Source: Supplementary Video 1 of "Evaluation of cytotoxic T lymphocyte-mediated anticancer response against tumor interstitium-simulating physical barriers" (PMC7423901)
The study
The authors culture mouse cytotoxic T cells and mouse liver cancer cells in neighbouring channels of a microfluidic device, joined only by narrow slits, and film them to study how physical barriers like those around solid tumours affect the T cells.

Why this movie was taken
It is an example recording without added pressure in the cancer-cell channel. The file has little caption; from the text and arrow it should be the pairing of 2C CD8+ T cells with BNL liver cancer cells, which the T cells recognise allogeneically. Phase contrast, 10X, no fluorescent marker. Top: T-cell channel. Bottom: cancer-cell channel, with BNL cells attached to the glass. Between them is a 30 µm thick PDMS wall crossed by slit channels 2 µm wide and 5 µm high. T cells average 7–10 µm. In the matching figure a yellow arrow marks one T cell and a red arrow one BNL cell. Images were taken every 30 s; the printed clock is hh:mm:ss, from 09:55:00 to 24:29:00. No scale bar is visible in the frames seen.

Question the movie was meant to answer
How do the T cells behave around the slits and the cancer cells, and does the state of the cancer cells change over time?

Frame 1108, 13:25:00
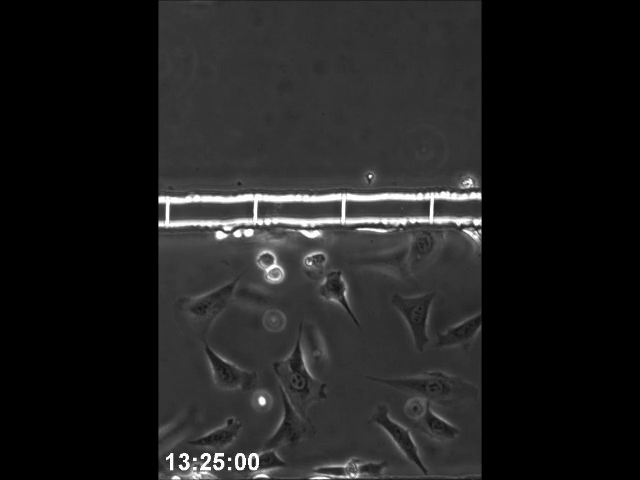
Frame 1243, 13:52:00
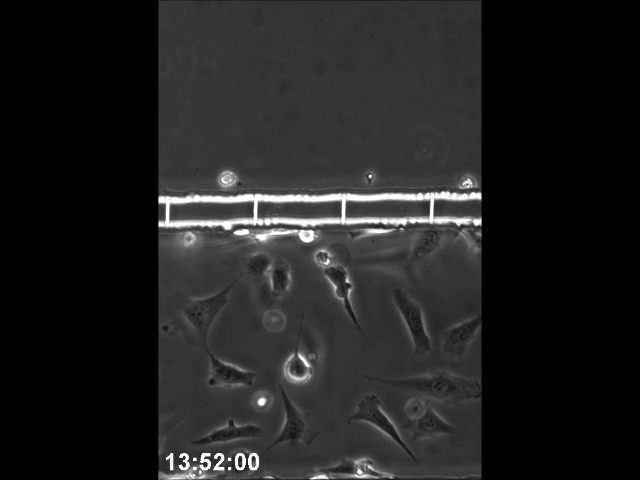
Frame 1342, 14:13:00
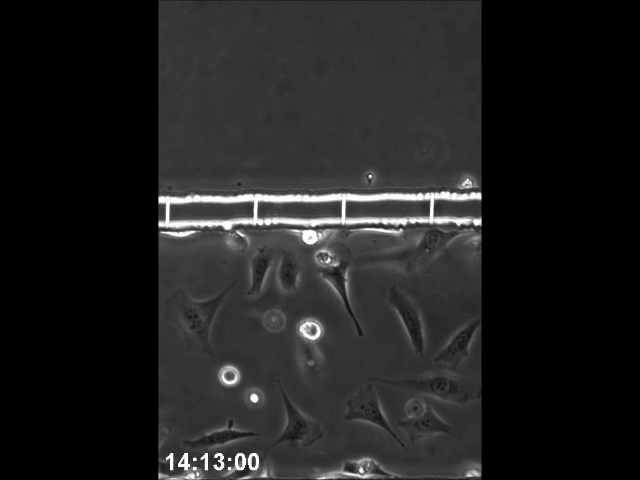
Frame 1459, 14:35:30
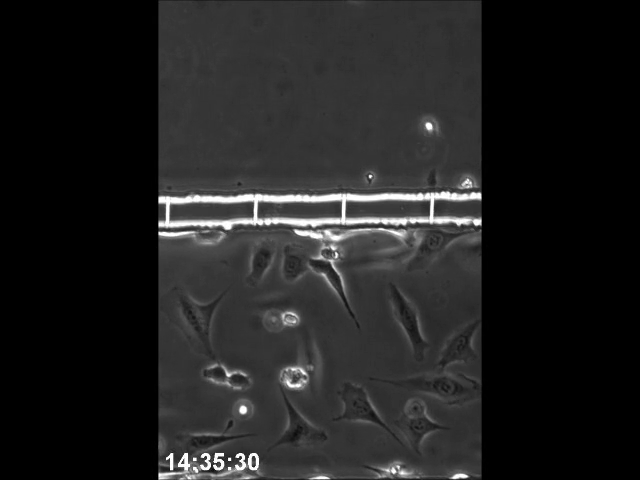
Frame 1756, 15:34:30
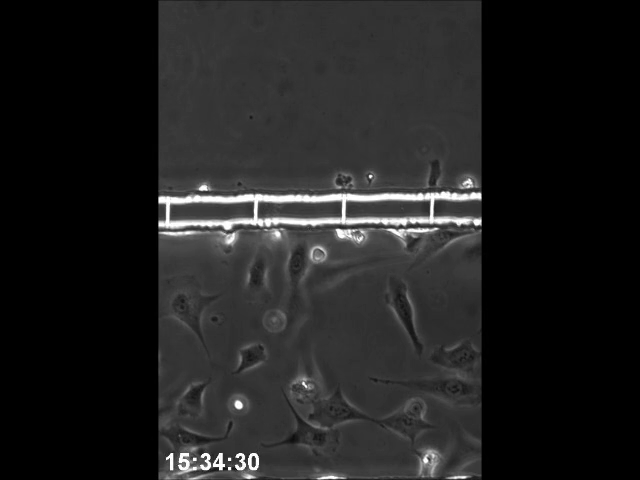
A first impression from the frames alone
Two sister BNL cells die within about half an hour of each other, only one with a visible T cell. Seen: the doublet at 13:25 gives two daughters that can be followed side by side at 13:52, 14:13, 14:35, 15:17 and 15:34-15:42. One is the third target: it is boarded by the T cell at about 15:42, rounds by 16:38 and is dark and granular by 16:47. The other, by position, appears to be the cell that pulls into a sphere at about 16:03 and darkens by 16:22 with no attacker seen. Both deaths show rounding, loss of brightness and little blebbing. The notes treat these as unrelated cells. Known: sister cells can share death timing through inherited protein levels. Inference: a shared inherited weakness, or sublethal damage to the mother or daughters, may have contributed. That would weaken the claim that the T cell alone caused the third death. Chance or a missed contact remains possible.

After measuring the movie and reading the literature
Twin cancer cells die nearly together, one untouched
In one pair of cancer cells born from the same division, the two died about 25 minutes apart some three hours later, one with a killer T cell on it and the other with none seen touching it; a single pair cannot tell inherited weakness from chance.

First, the limits. This is one event: one double death among three sister pairs that could be followed. The tests that would show a shared weakness, namely many pairs, a culture without T cells and a death reporter, cannot be run on this paper's movies. My automatic contact tracker failed in most frames, so "untouched" means untouched to the eye.

What is seen. A liver cancer cell beside the first target rounded by 13:05 and divided at about 13:18. Its two daughters flattened side by side and can be followed without a break. The left daughter stayed flat until 15:43, began to contract at about 15:46, was a bright sphere by 16:01 and lost its halo in a single step by 16:21. It did not divide and its corpse stays to the end. In no kept frame from 1121 to 1985 is a T cell seen touching it. The right daughter was touched by a T cell at about 14:27-14:42 and boarded again at about 15:43. It rounded by 16:37 and darkened at about 16:45 with the T cell still attached. The losses of brightness are about 25 min apart.

What is not shown is why. The right daughter died about 62 min after the second boarding, within the paper's 80.5 ± 33.9 min for this pairing. The T cell is enough to explain it, so the first reader's doubt about that kill is weak. The left death needs another cause: spontaneous death, contact outside the focal plane, a local effect of the attack next door, or something inherited. The mother did lie against the first target, and the T cell bulged toward or onto her edge at 497 and 577-593. Against that, she divided normally, four to five hours passed, and published recovery from a sublethal hit has a half-life of about one hour. I hold two nearby but separate deaths as most likely, at about one in two.

The paper does not discuss the untouched death in the text read or in the word search of the rest. Fig. 2 shows only the first kill, Fig. 4 crossing times, Fig. 5 kill counts. Similar death times of sisters are already known under drugs, over 93 pairs in cisplatin. What is left as new is a single anecdote in a T-cell co-culture.

The practical point is small: in this movie at least one cancer cell died with no T-cell contact seen, so a count of untouched deaths would help in reading kill counts.

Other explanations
(a) Shared inherited weakness, or sublethal damage to the mother passed on, ~20%. For: the mother's edge lay against the first target and the T cell bulged toward or onto it at 497 and 577-593; out-of-focus round cells overlie her at 1-325. Sister death times correlate under drugs. Against: no damage is seen; she divided normally and both daughters spread and moved for ~2.5 h; published damage half-life is ~57 min against ~4-5 h here; 2 of 3 followed pairs show no double death.
(b) Missed contact on the left sister, ~18%. For: one focal plane, no marker, out-of-focus objects cross here, 7 of 8 file frames not kept (file frames are themselves repeats at ~12 s per frame). Against: no contact in any kept frame from 1121 to 1985.
(c) Short-range bystander effect of the attack on the sister, ~10%. For: edges close, contraction starts ~3 min after boarding. Against: very quick for a soluble death signal (general knowledge); other neighbours live on.
(d) Identity swap, mitotic rounding or display artefact, ~2%: contradicted by checks.

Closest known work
PMC6299096 (opened at search words), the nearest: colon cancer cells in cisplatin, 93 sister pairs, death-time correlation ~0.64, not explained by proximity. Same: sisters dying at similar times. Differs: drug, many pairs, no T cells. PMC6303304 (opened): leukaemia cells in vincristine, sister times-to-death strongly correlated; differs likewise. PMC8410835 (opened at search words): sublethal additive T-cell hits, damage half-life ~57 min; same: repeated contacts before death; the passages returned do not follow hits into daughters. PMC10657439 (abstract only): CAR-T bystander killing through Fas, a lead for rival (c). Left as new: only the single anecdote of a sister pair in a T-cell co-culture; three searches returned no match.

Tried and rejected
Mitotic rounding of the left sister: it darkens and stays a corpse. Focus or brightness change at 1985: local to one cell. Identity swap: none. Automatic T-cell distance: a first version printed nothing, the second lost the cell in most frames; supporting only. First crop too low, not used for the sisters. Base rate of untouched deaths: attempted and not obtained; one pale body at the wall at about 3265 follows a blebbing cell beside a round cell, so contact there is unclear, and the round body circled by the authors at 3089 later splits in two and is not a death. No pair statistic was computed from three pairs.

